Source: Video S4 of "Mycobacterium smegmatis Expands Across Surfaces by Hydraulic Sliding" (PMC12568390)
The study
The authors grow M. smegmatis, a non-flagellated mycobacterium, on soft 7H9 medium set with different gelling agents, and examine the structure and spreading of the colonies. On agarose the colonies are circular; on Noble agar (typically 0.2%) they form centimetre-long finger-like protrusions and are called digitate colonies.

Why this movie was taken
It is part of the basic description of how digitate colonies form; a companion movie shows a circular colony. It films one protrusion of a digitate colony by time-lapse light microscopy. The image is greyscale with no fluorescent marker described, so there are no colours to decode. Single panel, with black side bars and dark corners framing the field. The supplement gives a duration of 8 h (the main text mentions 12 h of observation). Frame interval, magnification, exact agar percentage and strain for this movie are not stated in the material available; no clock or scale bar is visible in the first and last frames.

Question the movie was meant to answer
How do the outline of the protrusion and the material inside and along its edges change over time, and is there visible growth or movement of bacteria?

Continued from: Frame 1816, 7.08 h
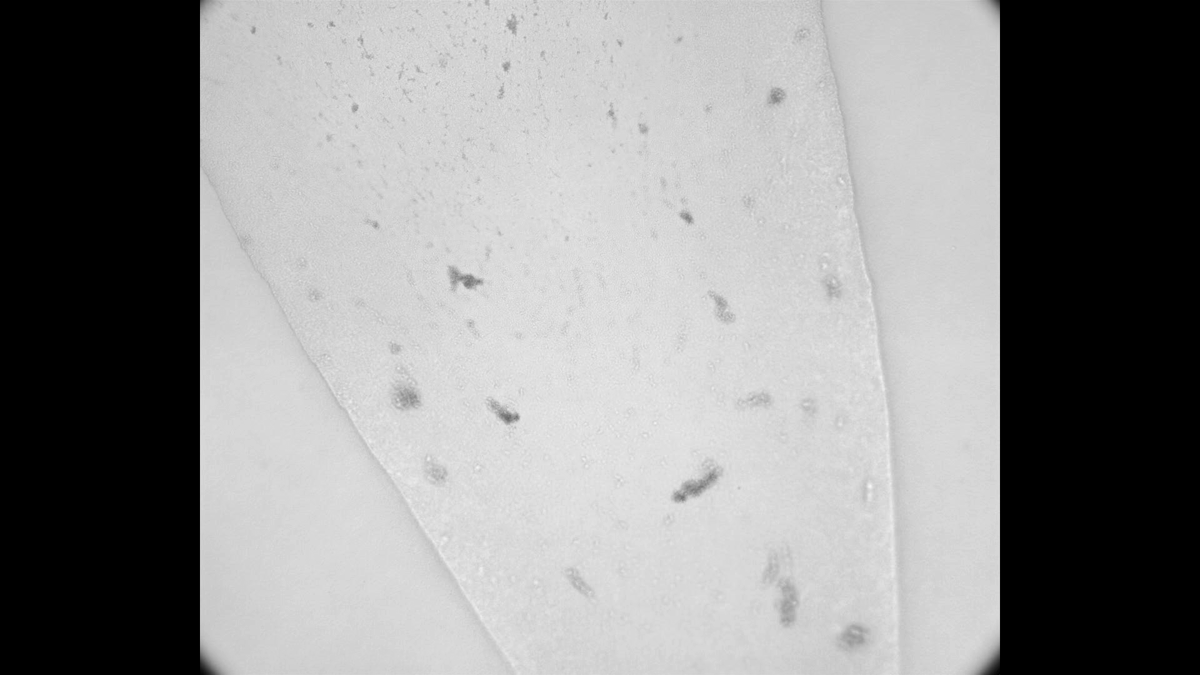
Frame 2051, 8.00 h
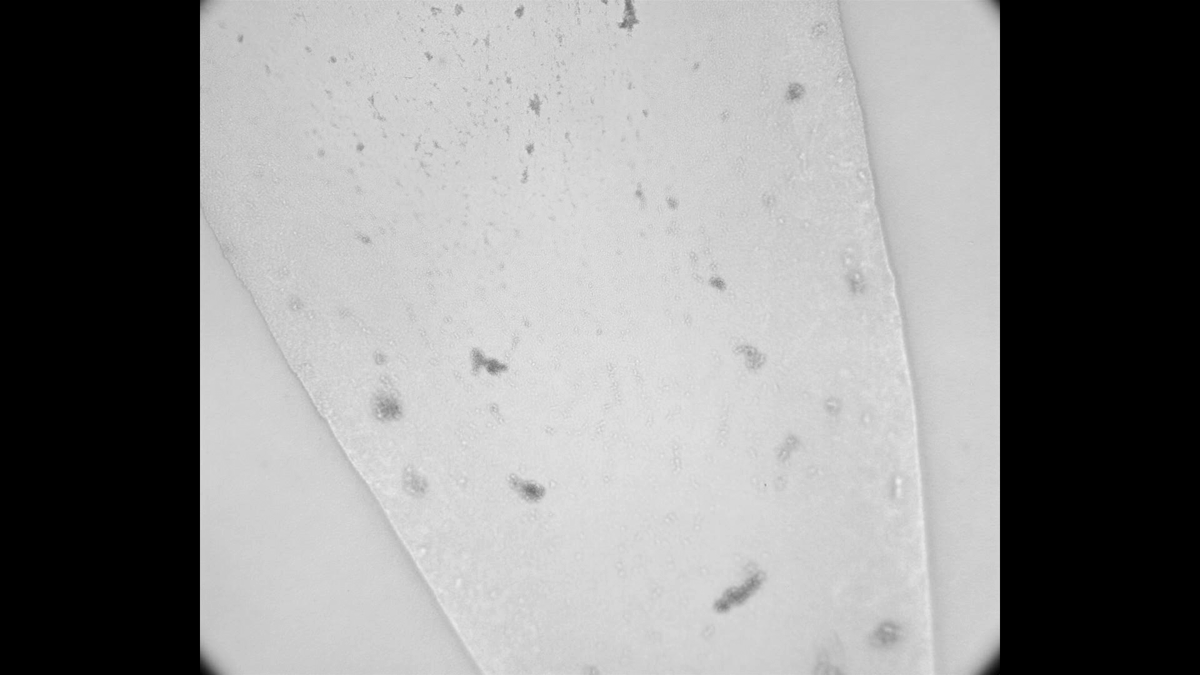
The finger is still fed along its core at the end of the movie, while the steep-side margin keeps gaining cells. The pale clump beside that margin falls from about half the long dark clump's pace to roughly 40%, so it is probably nearing capture. It turns well past crosswise, and its faint inner end runs ahead and partly separates. Farther back, another clump slows and turns crosswise too, supporting passive turning by shear. Clumps do not always keep their shapes, then: shear probably stretches them despite cohesion.

Transport is briefly fastest at the start, then fairly steady. Axial stretching is uneven: spacing grows by about 16% behind the long dark clump but shrinks by about 6% between two core clumps nearer the longer flank. Division, adding about 24% area at a three-hour doubling, could contribute, but flow clearly redistributes cells as well.

Width rises by about 16% near the front and 9% midway. A large dark clump arrives from the colony, confirming supply. No cells visibly leave the sheet, so collective displacement remains the best reading, with growth pressure and fluid flow unresolved.

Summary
The finger is a cohesive layer of non-flagellated mycobacteria that extends because a cell stream from the colony keeps feeding it. In the first hour its visible area more than doubled, too fast for local division at a typical three-hour doubling. Clumps carried by the stream moved toward the tip, which lagged to about two-thirds of their pace near 1.5 h and caught up. The core's pace peaked near 2.3 h at about twice its pace before the speed-up, and the tip left view around 4.2 h. Both flanks captured cells throughout: a small clump on the longer flank lost most forward motion by about 1.2 h, a crescent-shaped clump on the steep flank by about 3 h, two clumps on the longer flank soon after, a pale-centred clump by 3.9 h and the darkest one by 5.4 h. The steep-side margin then thickened inward, while the core kept advancing and the finger widened by roughly half midway along between 4.57 and 8.00 h. Stretching in the later core was about two-thirds of what a three-hour doubling would give, so division could supply it, but clumps still arrived from the colony at 8 h. Growth pressure and fluid flow both remain possible drives.

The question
The movie answers partly. It clearly shows the outline advancing and widening (0.00 to 2.17 h) and bulk movement of cells. At 4.57, 5.80 and 8.00 h, the long dark clump in the core travels far toward the tip, while clumps along both flanks mainly move outward. The rim stays continuous, its outline smooths, and no cells visibly leave it. Growth is not seen directly: individual divisions cannot be resolved, and after about 4.2 h the tip is out of view, so total area is unknown. The pattern favours passive collective transport over individual motility, but does not identify what drives it. In the authors' round-colony movie, by contrast, cells from the rim inward all move outward together, with no stalled margin in view.

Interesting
First, margin cells are not simply stuck. From 4.57 to 8.00 h, clumps on both flanks move roughly perpendicular to their local rim, even slightly backward on the steep side, yet neighbouring captured clumps change spacing by only about 0–6%. A three-hour doubling would more than double the area, so the margins behave as nearly rigid walls pushed outward, with little growth in the plane. Their cells may divide slowly or pile upward. The motion is certain, the mechanism tentative. Growth reporters and beads, on gels of different friction, could test it.

Second, shear turns and stretches clumps near the steep flank late on, and one partly separates. This could measure cell–cell cohesion; passive turning is likely. Comparing strains with altered glycopeptidolipids, which sliding requires (PMC5101647), would test whether envelope chemistry sets cohesion.

Third, the core may be fluid. The authors report that rocking a plate moves aggregates within a protrusion's core, and that with the pellicle removed a suspension flows over a bottom layer of bacteria. A fluid core between firm margins would fit the flow here, but this movie shows no depth: blurring clumps and the bright rim could be thickening or only focus. Confocal stacks with labelled cells and a dye in the fluid would distinguish these.

